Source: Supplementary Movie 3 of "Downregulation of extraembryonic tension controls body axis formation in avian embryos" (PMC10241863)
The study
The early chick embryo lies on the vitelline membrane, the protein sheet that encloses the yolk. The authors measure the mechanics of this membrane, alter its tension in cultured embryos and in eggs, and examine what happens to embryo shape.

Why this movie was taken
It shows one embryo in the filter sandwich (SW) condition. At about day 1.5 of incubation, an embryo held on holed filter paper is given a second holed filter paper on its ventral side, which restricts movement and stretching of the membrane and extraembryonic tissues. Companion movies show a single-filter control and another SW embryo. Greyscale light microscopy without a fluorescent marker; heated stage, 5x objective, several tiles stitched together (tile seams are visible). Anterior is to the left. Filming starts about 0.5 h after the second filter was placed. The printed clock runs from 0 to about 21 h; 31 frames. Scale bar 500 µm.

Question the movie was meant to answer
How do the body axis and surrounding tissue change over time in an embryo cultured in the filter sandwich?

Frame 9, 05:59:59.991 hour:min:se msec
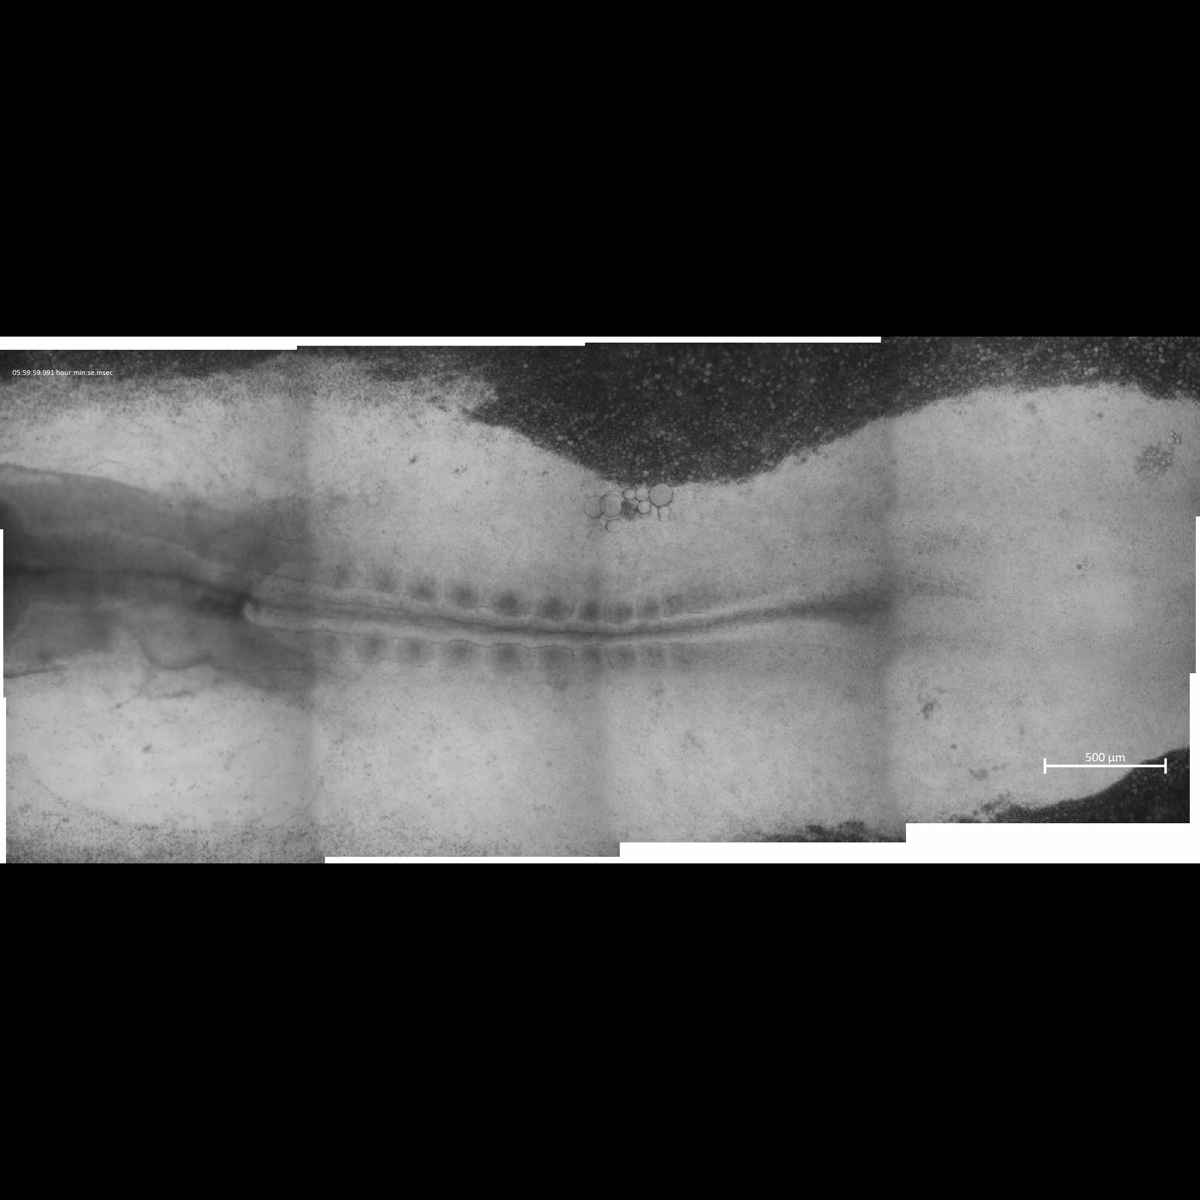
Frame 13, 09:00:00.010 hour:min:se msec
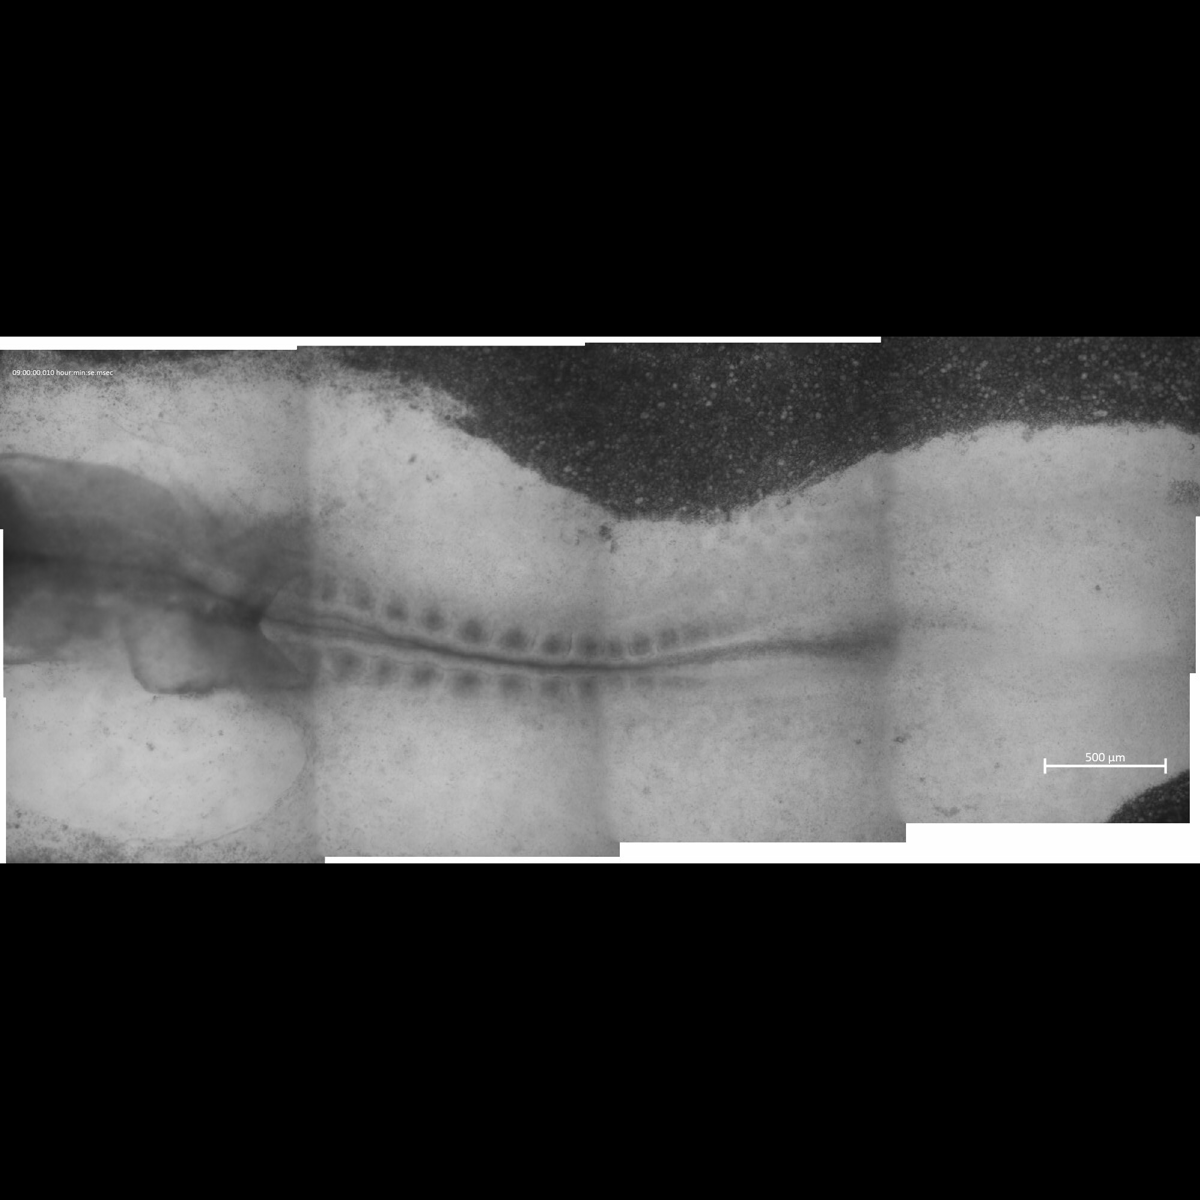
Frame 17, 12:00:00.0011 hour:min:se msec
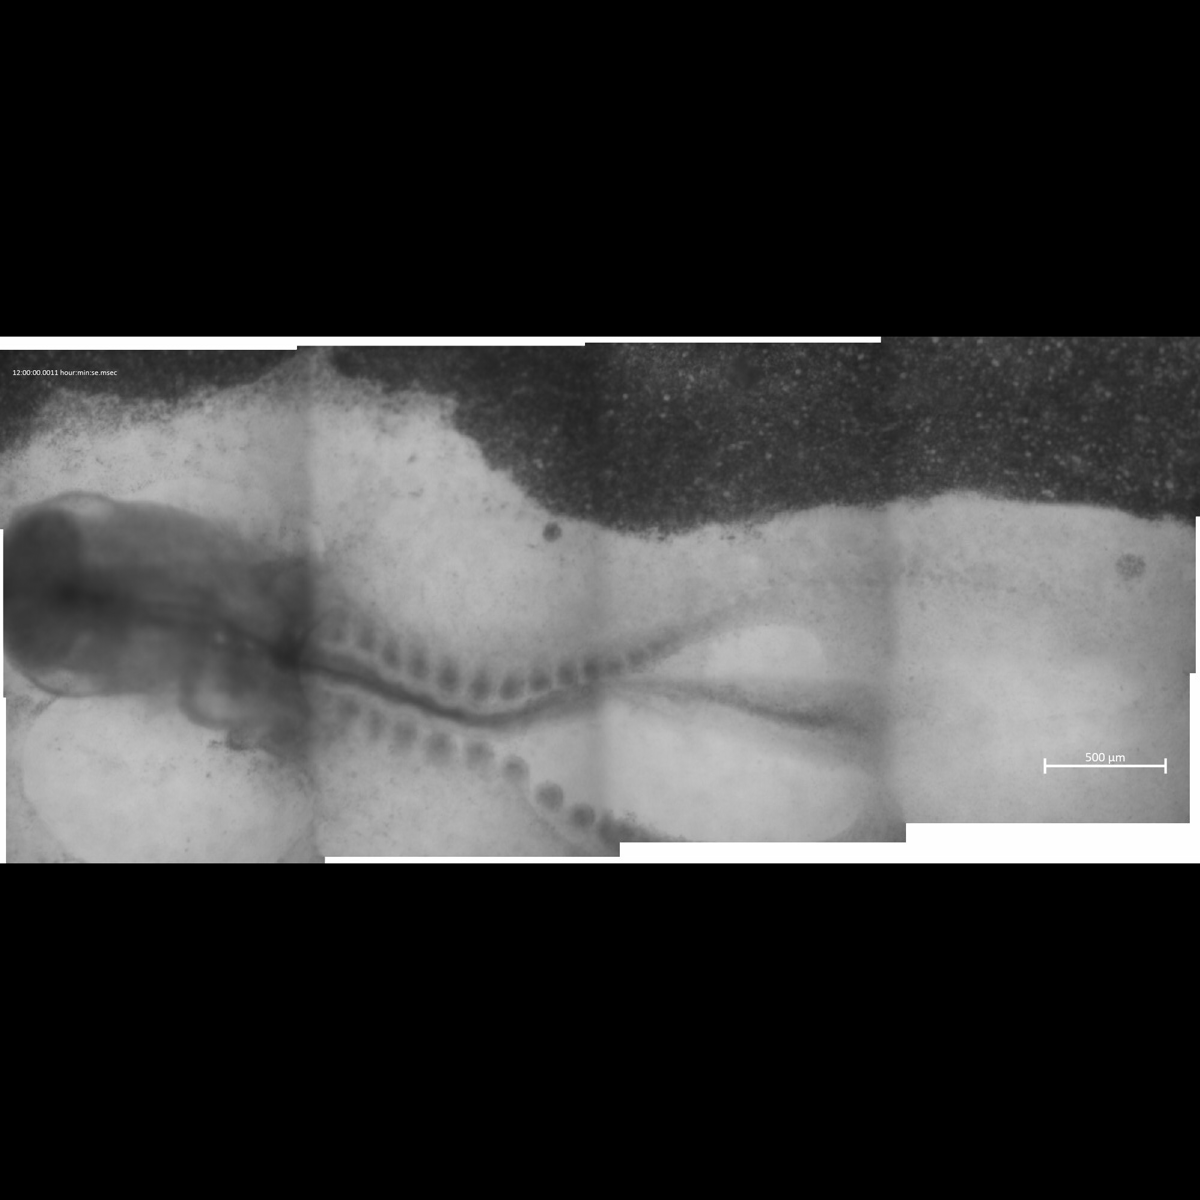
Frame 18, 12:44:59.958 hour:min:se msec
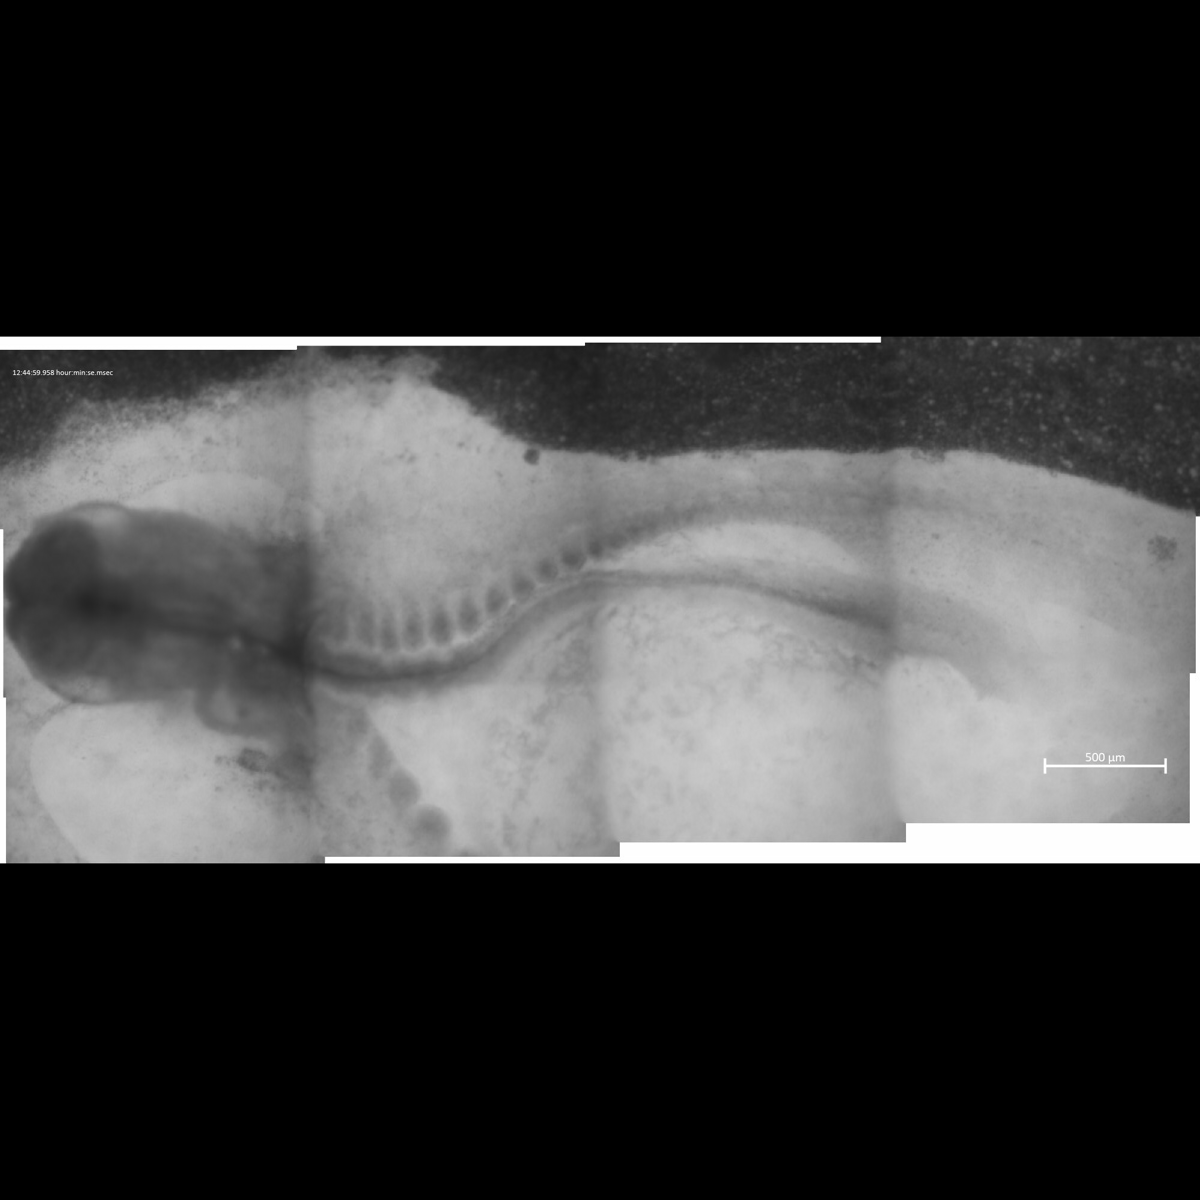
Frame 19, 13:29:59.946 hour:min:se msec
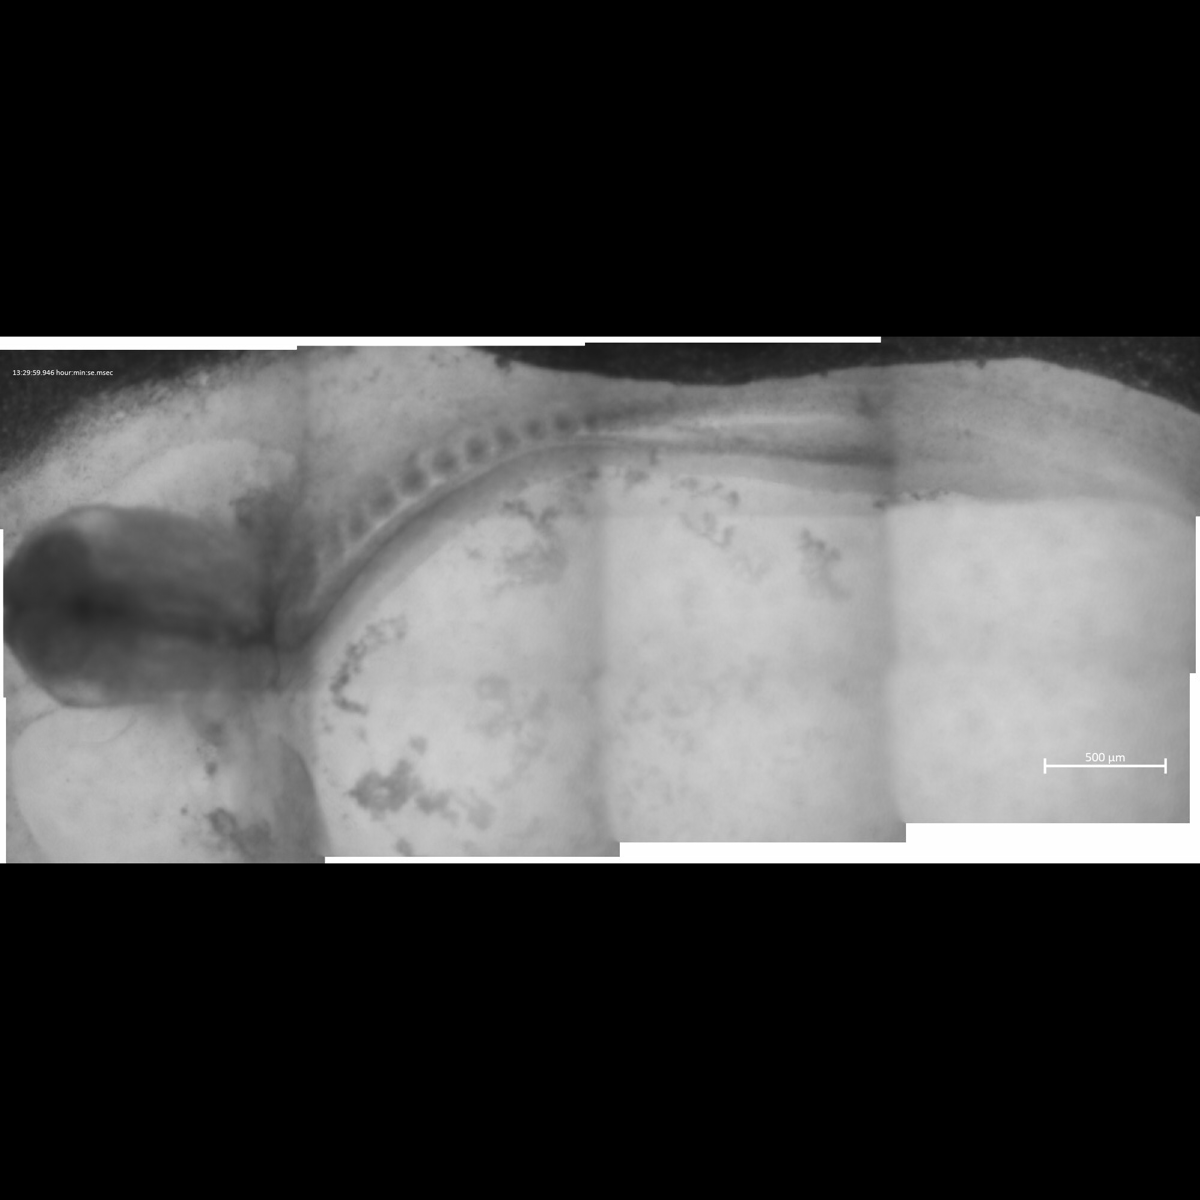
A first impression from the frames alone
The front of the sheet reverses as the midline gaps open, before the long tear. Frames: the headward-moving forebrain re-enters view from about frame 13-14 and moves roughly 150-200 µm tailward by frame 17. The dense anterior area opaca returns to view by frame 16-17. The first pale slivers beside the neural tissue appear in frame 14. Inference: an anterior hold or the blastoderm margin may have begun to give way first, so the sheet shortened from the front. On that reading, kinking and gap opening are consequences of lost anchorage, not of a trunk pushing against a firmly held head. Order cannot be settled at 45 min intervals. Slippage of a filter would look similar.

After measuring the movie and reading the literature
Chick trunk shortens from both ends before tearing
In the one filmed clamped chick embryo that tore (1 of 1), the trunk began to shorten about two hours before gaps appeared beside the spinal cord, with the head sliding back and the tail sliding forward, so the front did not simply let go; what caused it was not tested.

What cannot be tested comes first. This is one ruptured embryo (1 of 1), its filters and margins are out of view, and nothing measures force. Cause and loss of anchorage therefore stay open.

The reader's motion is real. The head moves headward early, halts at frames 10-11, is clearly reversed by frames 11-12 and travels about 211 µm tailward over frames 13-17. A non-tissue speck stays still, so the stage did not drift; the tracker recovers a known strain. Pale bands beside the neural tissue are normal borders at first, and become brighter than their surroundings, as gaps should, in frame 14. Head reversal thus precedes gaps by 1.5-2.25 h, though most travel accompanies the opening.

A release of the front is not the best reading. The tail reverses as well: its near part in the same interval as the head, its far part by frames 13-14, and the far presomitic tissue one interval earlier than the head. The somite row loses 8% of its length by frame 13 with little change in left-right spacing, and the head tile stays nearly rigid until frames 14-15. This agrees with the reader that the trunk is not pushing on a firmly held head.

Several measurements count against a neat account. The presomitic lead is one frame interval, and that tissue had also drifted headward at the start. The rearmost tile still stretches until about frame 14, which argues against uniform recoil. The head tile does shorten at the end, when focus is lost. Most important, intact embryos shorten too: the control's somite region at -0.016 to -0.018/h and the unruptured sandwich embryo's at -0.004 to -0.008/h, with slow head reversal in both (2 of 2). The ruptured embryo starts at a similar rate (-0.021/h at 11->12) and only then exceeds it (-0.040/h at 12->13). A rupture-specific precursor is therefore one or two frames long, if it exists.

My inference is that ordinary trunk shortening plus a drift towards the lower flank loads the weak presomitic seam, and that its opening draws both ends in quickly. Release at an unseen margin, a slack membrane and lifting remain possible.

The paper reports rupture in 11 of 37 sandwich embryos, where tears start and how they spread, and shortening in some unruptured ones; Fig. 4 shows related ruptures under inflation. I found no account of retraction from both ends before tearing in the passages and figures read, or in the papers searched. What remains new is a modest timing detail from one embryo.

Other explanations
1) Front anchorage gives way first (the reader), 1 of 1 embryo compatible in timing: head reverses before the gap. Against: tail turns in the same interval, presomitic tissue one earlier, no strain step or shortening at the front, early head speed 2-12 µm/h is within intact embryos. About 15%. 2) Trunk pushing on a firmly held head: against, as the somite row shortens and the head moves; under 5% after frame 10. 3) Ordinary late shortening alone: 2 of 2 intact embryos show it; explains the slow start (about 50% for that phase) but not 55-99 µm/h head speed. 4) Release at an unseen lower or posterior margin: fits downward drift; the still-stretching rear tile argues against a rear release before frame 13; about 15%. 5) Filter slip: stage and dish marks are still, and a rigid slip cannot move head and tail in opposite directions; slackening of the membrane not excluded; under 10%. 6) Lifting out of focus: clear from frame 15, partial contributor late. 7) An earlier tear in one layer: a pale sharp-edged oval beside the head sharpens at frames 8-9; it may be mesoderm-free proamnion; unresolved. Rivals overlap and do not sum to 100%.

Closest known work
Nearest: PMC10241863 (source; opened by passages, Figs 3 and 4): same movie, reports rupture sites and that some unruptured SW embryos shorten; what is left is only the measured order and two-ended motion in this one embryo. PMC7109633 (opened, passages): axial stretching of chick embryos, many cultures torn; tearing under imposed load, no retraction sequence found. PMC9490332 (opened, passages): edge attachment needed for expansion and generates tension; no axis rupture found. PMC13547755 (opened, passages): regional adhesion of blastoderm; no retraction time course found. PMC13680966 (not opened, title and abstract opening): raised tissue tension and neural tube defects in chick.

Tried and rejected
Front somite notch as sole head marker (the portal normally moves tailward). Whole-field lateral strain after frame 13 (includes the gap). Lower posterior speckle after frame 13 (lock lost). Wide-window static speck test (noisy). Claim that all shortening before the gap is peculiar to rupture: rejected, since the intact control's somite region shortens at up to -0.0185/h. Claim of uniform sheet relaxation: rejected, since the rear tile still stretches. Control tail strain in a check rests on as few as 16 patches early and was not used. Stage drift and repeated frames (frames 2-17) excluded.

